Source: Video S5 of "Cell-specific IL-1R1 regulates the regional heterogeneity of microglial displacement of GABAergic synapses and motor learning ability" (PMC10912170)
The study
The authors examine how closely microglia sit against neuronal cell bodies in the cortex of adult mice, and how this relates to GABAergic synapses, neuronal activity and motor learning.

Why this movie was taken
It compares the activity of individual neurons with and without a microglial cell extensively attached to the cell body. It is in vivo two-photon imaging through a cranial window over the motor cortex of a CX3CR1-CreER/+;Ai14 mouse. Glutamatergic neurons carry virally delivered GCaMP6(s) under CaMKIIα (green, brighter when calcium rises); microglia are red after tamoxifen. Single panel; yellow arrowheads labelled "Association" and "No" point to a neuron extensively associated with microglia and one that is not. No drug treatment is indicated for this movie. The methods give 930 nm excitation, depth 150–200 µm, and 1800 continuous frames over 4 min per field; whether the file plays at that timing is not stated. No clock or scale bar is visible in the supplied frames.

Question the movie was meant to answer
How do calcium signals over time compare between a neuron with an associated microglial cell and one without?

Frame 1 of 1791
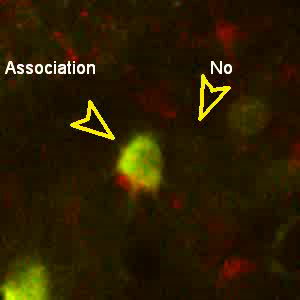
In motor cortex, excitatory neurons fire when their synaptic input outweighs inhibition, much of which arrives through GABAergic synapses on the cell body. Spikes open voltage-gated calcium channels, and GCaMP6 reports the calcium that enters, rising within a few hundred milliseconds and fading over about a second. Microglia, marked by the Ai14 reporter, survey the tissue with motile processes and can lie flat against a soma. From other work, such contact could shield or remove inhibitory synapses, or sense activity through signals such as ATP; the movie asks only whether a contacted neuron's calcium behaves differently over time.

At the start, the "Association" neuron already has strong GCaMP signal across its soma, with a microglial element pressed against its lower edge and mixed signal where the two overlap. This contact may extend above or below the optical plane. The "No" neuron is barely distinguishable from background at its arrowhead, consistent with low calcium, though weak expression or a slightly different depth would look the same. A nearby soma shows a faint ring, probably indicator excluded from the nucleus, while another at the field's edge is bright. One frame cannot separate a calcium transient from high baseline fluorescence, so each cell must be judged against its own later signal.

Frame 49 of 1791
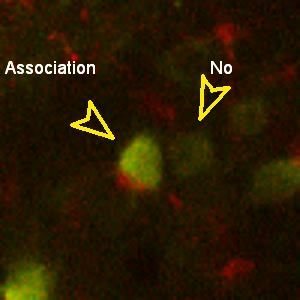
Several neurons, including both marked cells, take up a little calcium at nearly the same time, probably from brief bursts on shared excitatory input. The "Association" soma loses about a fifth of its strong signal over some 3 s at the acquisition rate, regains most of that loss within about 1.6 s, then declines again. Just before this rebound a soma at the field's edge nearly doubles its signal within about 1.2 s and then decays slowly, and the bright soma at the opposite corner also rebounds. The "No" neuron stays dim, but gains a little in two small steps, the second of them during the rebound.

The neighbouring ring-like soma dims steadily and a thin curved process near the edge disappears, so a small change in depth may contribute. Refocusing alone is a poor explanation for separate cells rising within about 2 s while the background and the microglial landmarks hold. The microglial element stays against the same side of the "Association" soma. The "No" neuron's near-absence in the first frame remains weak evidence of low calcium, because that frame was heavily compressed.

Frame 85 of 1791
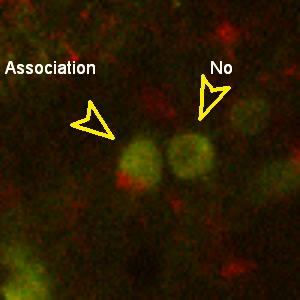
The "No" neuron now fires what looks like a genuine somatic calcium transient, probably driven by a burst of spikes opening voltage-gated calcium channels. It dims by about a quarter, then more than doubles over the last nine frames or so (about 1.2 s if the file keeps the acquisition rate). Its cytoplasm forms a bright rim around a darker centre, as expected when GCaMP is largely excluded from the nucleus. A focal shift explains this poorly, because the nearby dim soma and the microglial landmarks barely change. The cell's earlier dimness therefore probably did reflect low calcium.

The "Association" neuron declines by about a third over the first 3.5 s, then levels off with a slight upturn as its neighbour fires. The soma at the right edge declines alongside. In both, pumps and exchangers are probably clearing calcium after earlier activity, though slow drift could contribute. The microglial element stays against the "Association" soma as its signal falls, so the contact alone does not set that signal moment to moment. One rise and one decline cannot yet tell us what the contact does.

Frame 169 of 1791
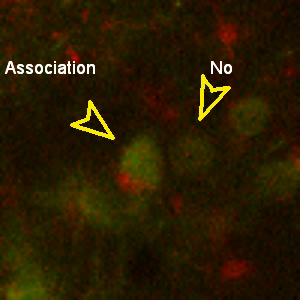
The "No" neuron is clearing the calcium from its burst in two stages. Its soma loses about half of the signal within some 3 s at the acquisition rate, rests on a low shoulder for several seconds, then sinks further but stays above background. Its dim neighbour holds its signal or sharpens slightly, supporting a true transient over a focal shift. The shoulder is longer than GCaMP6s alone usually needs after brief firing, so sparse spiking probably continued after the main burst.

The "Association" neuron follows a different course: it dips for about 4 s, stays low, rises by roughly a third within about 1.6 s, then slips back, always above its neighbour. The step-like rise suggests a small burst, which the uncontacted cell does not share. The microglial element stays against the soma throughout.

Late on, diffuse GCaMP signal rises just beyond this contact, without a soma outline, probably from active dendrites or an out-of-focus neuron. Thin neurites elsewhere also flash briefly while microglial landmarks hold, so the vanishing process I earlier linked to depth change may equally have been activity.

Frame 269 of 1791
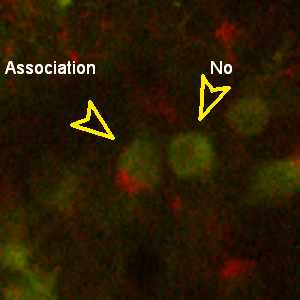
The "No" neuron fires a second burst after falling quiet. Its soma sinks into the background for about half the interval, then brightens in two steps over the last 25 frames or so (about 3.4 s at the acquisition rate), overtaking the "Association" neuron. Its unmarked neighbour changes far less, so this is probably renewed spike-driven calcium entry rather than refocusing, and the climb suggests spiking that builds up.

The soma at the field's edge runs on its own schedule, jumping within about 2 s while the "No" cell is silent, then decaying slowly. These neurons are therefore not driven as one population.

The "Association" neuron slides to its dimmest level so far, which weakens stronger expression as the sole reason for its early brightness; some of that was probably calcium. It then gains about a fifth as its neighbour bursts, so some input may be shared, though it fires no comparable burst. The microglial element stays attached throughout. Quieter firing under contact is possible, but one pair cannot show cause.

The diffuse signal beyond the contact fades, and a thin neurite elsewhere flashes briefly, probably a dendrite.

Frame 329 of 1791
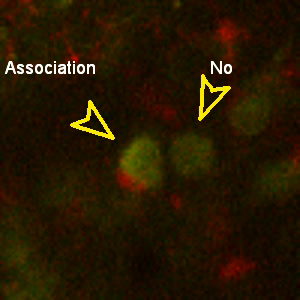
The "Association" neuron now fires its strongest burst so far, so close microglial contact does not prevent strong calcium entry. Its soma dims slightly at first, then doubles within about 15 frames (2 s at the acquisition rate), with a cytoplasmic rim around a darker nucleus. A faint streak leaves the soma past the contact at the peak, probably a proximal dendrite filling with calcium as spikes spread back into it. The signal then falls over the next 4 s or so, staying above its pre-burst level, as pumps and exchangers clear calcium.

The "No" neuron meanwhile comes down from its second burst, pausing briefly during its partner's rise. Largely opposite courses in adjacent cells argue against refocusing and for separate synaptic drive. A neurite near the unmarked neighbour also brightens briefly.

The microglial element keeps its position through the rise and fall, so the burst needs no visible change in contact. This weakens my suggestion of quieter firing under contact.

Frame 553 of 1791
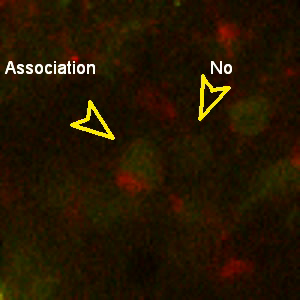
Both marked neurons go through another active period and then fall quiet, each with its own timing. Early on they brighten together, and fine processes appear below the "Association" soma past the contact, probably proximal dendrites filling with calcium. The "No" neuron holds its signal for several seconds, then declines to almost background. The "Association" neuron drops sooner but recovers twice, more weakly, before reaching a low level, which suggests repeated short bouts of spiking with calcium clearance between them. Its last recovery coincides with diffuse GCaMP signal beyond the contact, so shared local input or out-of-focus fluorescence could contribute.

A previously invisible neuron above the pair flashes as a cytoplasmic ring around a dark nucleus and disappears within about 5 s, and the soma at the right edge peaks later. The steady unmarked neighbour argues against refocusing.

The microglial element stays attached through both activity and silence. The early overlap shows the pair can be active together, so the opposite courses I noted earlier are not a fixed relationship.

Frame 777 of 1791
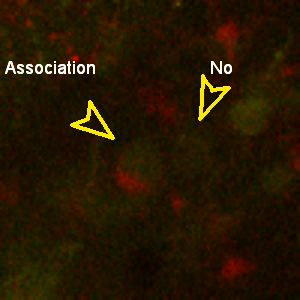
The pair's roles now reverse: the "Association" neuron fires two bouts while the "No" neuron stays near background. The contacted soma brightens modestly, falls back, then rises to a stronger peak about midway, with a bright cytoplasmic rim around its nucleus. It then dims over roughly 10-15 s at the acquisition rate, probably as spiking tapers and calcium is cleared.

Other neurons join only in part. The diffuse signal beyond the contact returns with the first bout, and a previously unseen cell below the pair flashes with the second, suggesting briefly shared input. The soma at the right edge peaks between the two bouts and decays slowly.

The microglial element stays attached from peak to silence. The "Association" soma ends nearly as dim as the "No" cell while the unmarked neighbour remains visible, so its early brightness was probably mostly calcium rather than the stronger expression I proposed. The more active cell changes with time, so a short window cannot rank the pair.

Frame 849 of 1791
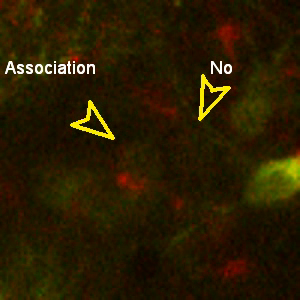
Both marked neurons stay mostly silent while cells around them fire in turn, so local activity does not simply recruit the pair. The "Association" soma fades further into background. The "No" soma shows only a slight, brief lift early on, too weak to call a burst.

Beyond the microglial contact, GCaMP signal rises within about 1.6 s (at the acquisition rate), first as a cup-shaped soma edge with a process, then as a second patch reaching under the contact. Both fade over the following 6-8 s. My "diffuse signal" therefore probably includes at least one neuron lying partly out of focus, whose light could contaminate measurements of the contacted soma. Midway, a patch and a neurite brighten beside the unmarked neighbour, probably another cell and its dendrite.

The edge soma sinks almost to background, then jumps within the last 12 frames, its cytoplasm bright around a darker nucleus: probably an intense spike burst. The microglial element remains in place while its neuron is quiet.

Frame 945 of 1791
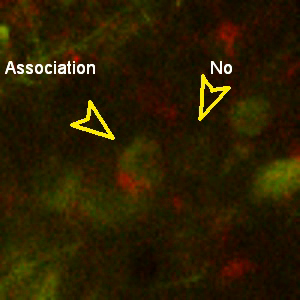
The "Association" neuron becomes active again, but weakly: its soma climbs out of the background, mostly within about 2.5 s (at the acquisition rate), and holds a dim cytoplasmic rim around a darker nucleus. So low a rise, followed by a plateau, suggests sparse spiking that balances clearance rather than a burst. The neuron just beyond the contact peaks first and is already fading as the contacted soma climbs and holds its signal, so stray light from it cannot fully explain the rise. The unmarked neighbour also sharpens slightly, so a small depth change may contribute.

The "No" neuron lifts faintly over the same seconds and then sinks back while its partner stays up, so they may share a weak input that keeps only the contacted cell going. The edge soma decays, then fires again about 1.5 s earlier, together with the neuron beyond the contact, and more strongly than before. Late on, long neurites and a patch of cells farther away brighten, so activity spreads to other cells without strongly recruiting the pair. The microglial element stays attached throughout.

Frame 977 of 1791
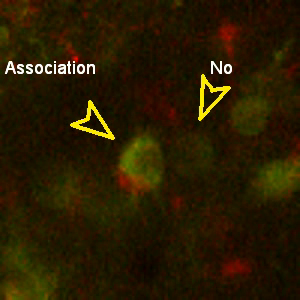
The "Association" neuron's weak activity now builds into a clear calcium rise, probably because its spiking accelerates. The soma brightens modestly, pauses about midway, then climbs again to its highest level of the interval, all within 32 frames (about 4.3 s at the acquisition rate), with a strong cytoplasmic rim around a darker nucleus. The low rise I attributed to sparse spiking therefore looks like the lead-in to a burst.

The neuron beyond the contact fades over the same seconds, so its stray light cannot produce this increase. The unmarked neighbour is nearly steady, which also argues against refocusing.

The "No" neuron responds only weakly: its soma emerges shortly after its partner's first step, then holds or slips slightly while its partner keeps climbing. Brief shared input is possible, but the two cells clearly respond with different strength and duration.

Farther away, one cell flares within the first second and then decays, another at a corner of the field begins to rise at the end, and a neurite beyond the unmarked neighbour brightens late. The microglial element again holds its position through the rise.

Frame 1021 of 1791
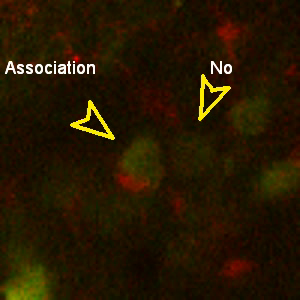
The "Association" neuron's burst ends and its calcium is cleared. Its soma peaks within the first second at the acquisition rate, then dims smoothly over the next 5 s and loses the strong contrast between cytoplasmic rim and nucleus. The fall has a time constant near 3 s, somewhat slower than GCaMP6s decay after a brief event, so spiking probably tapered off while pumps and exchangers removed calcium. The unmarked neighbour dims only slightly, so focus drift is unlikely to explain most of the fall.

The "No" neuron lifts faintly just after its partner's peak and sinks again, so any input they share recruits it only weakly.

As the contacted soma quietens, a neuron in the group farther away jumps within about 1.2 s and then decays slowly, probably after a spike burst of its own. The neuron beyond the contact and the edge soma fade.

The microglial element keeps its place. It stands out more as the GCaMP signal overlapping it falls, which need not mean that the contact has grown.

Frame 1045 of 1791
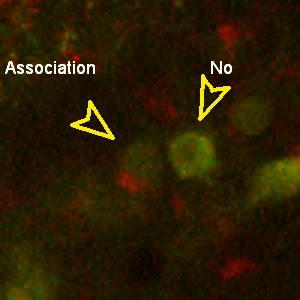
The "No" neuron fires its sharpest burst so far, and the edge neuron fires with it. The "No" soma is almost at background until its calcium more than doubles within about nine frames (about 1.2 s at the acquisition rate), still rising at the end, with a bright cytoplasmic rim around its nucleus. So fast and large a rise suggests a tight volley of spikes, unlike the gradual build-up of its second burst.

The edge soma starts to rise just beforehand, about 0.4 s earlier, and climbs over the same frames, its signal extending into a tapering process, probably a proximal dendrite. The steady unmarked neighbour argues against refocusing. The two cells probably received a shared excitatory input, which qualifies my earlier view of independent schedules.

The "Association" neuron is not recruited: it finishes clearing calcium and stays on a low plateau. The neuron beyond the contact begins a weak rise about a second before the joint burst and is still slightly raised during it. The microglial element stays attached, but weaker input or recovery after its recent burst could explain the contacted neuron's silence as well as contact could.

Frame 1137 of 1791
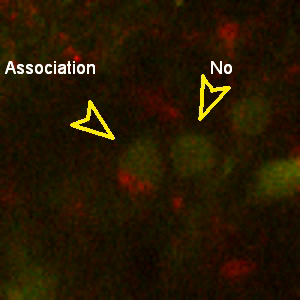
The "Association" neuron joins in after a delay, then both marked cells clear calcium together. The contacted soma is at its faintest while the "No" neuron is still bright, then jumps within 16 frames (about 2 s at the acquisition rate), with a bright cytoplasmic crescent around a darker nucleus. A spike burst is likely, since the unmarked neighbour barely changes. Firing so soon after the "No" cell's burst makes lasting depression from its own earlier burst, or a block imposed by contact, a poor explanation for its silence; input arriving later is more likely.

The "No" soma holds its signal for about 4 s, then both fade over the next 8 s. The "No" soma loses its rim, leaving an even, low signal, as spiking probably tapers and pumps catch up.

The edge soma fades, jumps again while the pair is declining, and stays bright, so its earlier synchrony with the "No" cell was temporary. The microglial element stays attached throughout.

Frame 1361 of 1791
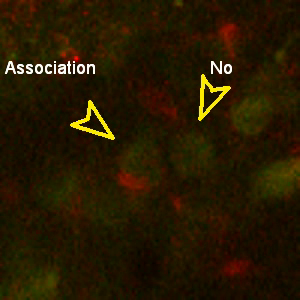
Both marked neurons fall quiet and then fire together again, more weakly than in their strong earlier bursts. Both somata sink almost to background over about 15 s at the acquisition rate. They then brighten in two steps over about 5 s, a small one and, after a short pause, a larger one, with cytoplasmic rims around darker nuclei, and lose most of that signal over the next 5 s. Each reaches little more than half the signal of its strongest bursts, and their earlier joint activity was brighter. Because both steps coincide in the two cells, shared excitatory input is likely. The contacted neuron reaches a level close to its partner's, so the attached microglial element, still in place, neither blocks its recruitment nor clearly prolongs its calcium.

The edge soma had dimmed and jumped twice, some 10 s and 5 s before the pair's peak, staying bright through their burst, so its drive only partly overlaps. The neuron beyond the contact lights up weakly while the pair is declining.

The unmarked neighbour sharpens twice alongside a nearby process, through its own activity or a small depth change, so it is a less steady reference than I assumed. It does not brighten with the joint burst, however, which argues against refocusing there.

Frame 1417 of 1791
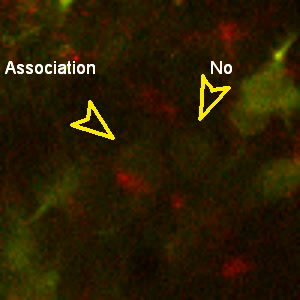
The pair keeps clearing calcium after its joint burst, while neurons around it fire without recruiting either cell. Both marked somata fade almost into background, so the contacted neuron returns to low calcium much as its partner does.

Beside the unmarked neighbour, a larger neuron gives a small transient early on, subsides, then surges in the last nine frames (about 1.2 s at the acquisition rate). Its soma fills with GCaMP signal together with a tapering process and a bright spot along it, probably a proximal dendrite invaded by back-propagating spikes. The neighbour's round outline persists beneath this signal, so these are two overlapping cells, and some of the neighbour's earlier "sharpening" was probably light from this one.

The neuron beyond the contact dims, then lights up again with a process during the surge, as do distant neurites, suggesting input shared by a subset of cells. The edge soma dips and partly recovers midway. The microglial element stays attached throughout.

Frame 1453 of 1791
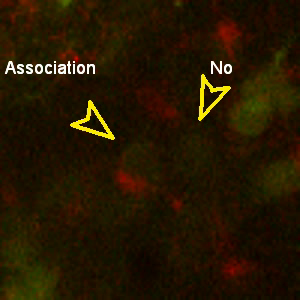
The larger neuron beside the unmarked neighbour finishes its surge and clears calcium. Its soma holds for about the first 1.5 s (at the acquisition rate), then fades over the next 3 s, while the bright spot on its process starts to fall sooner. A thin dendrite has more membrane per volume than a soma, so its pumps and exchangers probably lower calcium faster. The neighbour keeps its round signal and stands out again as the overlapping light falls, which supports the reading of two cells.

The neuron beyond the contact loses its soma and process signal over the same seconds, and the distant neurites dim, as expected if a shared input had ended. One cell in the far group stays bright while the one beside it fades, so the quietening is not uniform.

Both marked neurons stay near background. A faint rim on the "Association" soma is too weak to call firing, and slight sharpening of microglial landmarks suggests a small depth change. The microglial element remains attached.

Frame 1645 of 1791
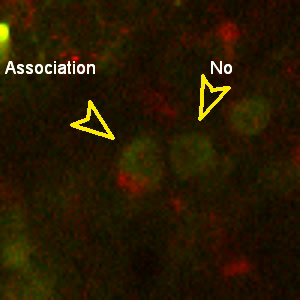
Both marked neurons become active again, and their main rises coincide although their strength differs. The "No" soma lifts first and modestly while the "Association" soma is still faint. About 2 s later (at the acquisition rate) the contacted soma doubles its signal within some 2.5 s to a strong cytoplasmic rim, probably through a spike burst, and the "No" soma rises a second step in the same seconds. Shared input that recruits the contacted cell more strongly would fit.

The "Association" soma loses about half of its gain over the next 3 to 4 s, but a low, slightly uneven plateau persists for about 13 s, longer than GCaMP6s decay alone should take, so sparse spiking probably continues. The "No" soma falls sooner, lifts weakly once more and sinks almost to background. In the last second or two both lift again together. Stray light is an unlikely cause of the main burst, because the patch beyond the contact brightens before and after it but fades during it. The microglial element stays attached throughout.

The larger overlapping neuron goes dark while the unmarked neighbour remains, further supporting two cells. At the field's edge beyond the "Association" neuron, a previously dark cell becomes intensely bright within the last 3 s or so, probably a strong burst, though little of it is in view.

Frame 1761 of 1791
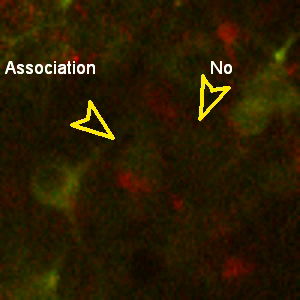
The "Association" neuron fires once more on its own while the "No" neuron falls silent. Both somata fade over the first 5 s or so (at the acquisition rate). The contacted soma then brightens within about 2.6 s to a strong cytoplasmic rim, probably from a spike burst, and sinks almost to background over the next 8 s as calcium is cleared. The "No" soma keeps fading through its partner's burst until it is barely detectable, so any shared input did not visibly recruit it. The microglial element stays attached throughout.

The edge soma peaks just before this burst, and the intense cell at the opposite edge has already faded. Later, in the last 2.6 s or so, a neuron beside the contact becomes clear, with a ringed soma and tapering processes, probably the cell I had called diffuse signal. The larger overlapping neuron and the bright spot on its process light up with it, as in its earlier surge. Such repeated pairing suggests input shared by this subset, and the marked pair stays outside it.

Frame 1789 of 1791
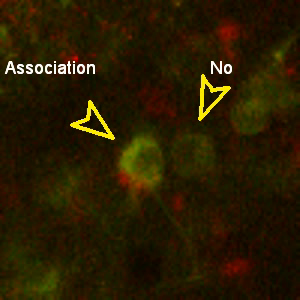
The "Association" neuron fires a steep burst as the movie ends, and the "No" neuron joins more weakly. The contacted soma stays near background until its calcium surges over the last nine frames (about 1.2 s at the acquisition rate), giving a bright cytoplasmic rim around a darker nucleus. A long, fine process appears beyond the contact with this surge, probably a basal dendrite or the axon filling with calcium. The "No" soma emerges over the same seconds as a dim ring, so shared input with unequal recruitment is likely.

The neuron beside the contact fades before the burst, ruling out its stray light, and a ringed cell above the pair brightens and fades beforehand. The larger overlapping neuron dims while its neighbour persists, which argues against simple refocusing.

The microglial element stays attached. Across the movie, contact is compatible with silence, lone bursts and joint bursts; whether it shifts their rate or size needs quantified traces from many neurons.

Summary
Excitatory neurons spike when synaptic input overcomes inhibition. Calcium then enters and GCaMP6 brightens, fading as calcium is cleared. At the acquisition rate (about 7.5 frames/s; playback timing unconfirmed), the movie spans about 4 min.

The "Association" neuron starts bright and declines with small rebounds, probably clearing calcium from earlier firing. The "No" neuron bursts first, by about 11 s and again by 36 s. The contacted neuron's first strong burst comes between 36 and 44 s. Both are active together early in 44–74 s, then the contacted cell fires two bouts nearly alone by 104 s. After a quiet spell it builds to another burst by 130 s. The "No" neuron fires its sharpest burst by 139 s, and the contacted cell follows several seconds later. They burst together, more weakly, shortly before 181 s. Afterwards the contacted cell fires three clear bursts (about 202, 227 and 238 s), while its partner gives weaker rises, two of them in step with its bursts, and both rise modestly near 220 s.

The microglial element stays against the soma throughout. Surrounding neurons fire in changing combinations, so drive is only partly shared.

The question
The movie answers partly. Judged by raw brightness, the contacted neuron shows more clear calcium rises, about 9 to 11 against 5 to 8 depending on the threshold. Much of that excess depends on how the cells are scaled: the "No" neuron has a dimmer resting signal, and relative to its own baseline it shows nearly as many rises (about 8 to 12 against 9 to 15), with the largest single burst after the opening decline. After frame 269 the average signal above baseline is similar in the two cells (about 1.6 and 1.4 times baseline). These ratios are rough because the background correction is large.

The timing differs more clearly. The "No" neuron leads early (frames 49–269) and bursts in fewer, larger episodes. The contacted neuron's rises are more spread out, and only it bursts strongly at frames 665, 980 and 1700. Joint rises (before frames 553, 1361 and 1645) show that both can be recruited together; they share some activity, weakly. The contact is unchanged through all of this. Contact therefore does not prevent firing, and this pair does not show that it raises or lowers it. Expression, focus, stray light and different inputs are uncontrolled. Quantified traces from many neurons, or the same neuron before and during contact, are needed.

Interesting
First, a fine process leaves the contacted soma beside the microglial element and is clearest at frame 1789, but it also lights up along the same path in earlier bursts (such as frames 301, 665 and 980) and follows the soma's signal. It therefore almost certainly belongs to this neuron, as a basal dendrite or the axon. In other work microglia contact axon initial segments and keep that contact into adulthood (PMC8128155), so the contact may lie near the spike-initiation site. I am unsure of its identity; z-stacks and later ankyrin-G staining of the same cell would tell.

Second, the contact holds its place for the whole movie, through bursts and silence, with no trend in its area, although microglial processes usually move within minutes. It may be a stable adhesion or part of a microglial cell body. In other work, activated microglia lying against cortical somata displace inhibitory terminals and firing becomes more synchronous (PMC4109015); nothing here reports the synapses. I am confident of the stability in this plane, but not in depth. Repeated z-stacks, with activity raised or silenced, would test it.

Third, the neuron beside the contact and the larger overlapping neuron brighten together most strongly at frames 1417 and 1761, largely without the marked pair. Their signals also correlate before these events, more than chance shifts in time would give, yet the first cell also fires without the second (near frames 796 and 904). Partly shared input is likely; my confidence is moderate. Pairwise correlations with neuropil subtraction, in longer recordings, would test it.

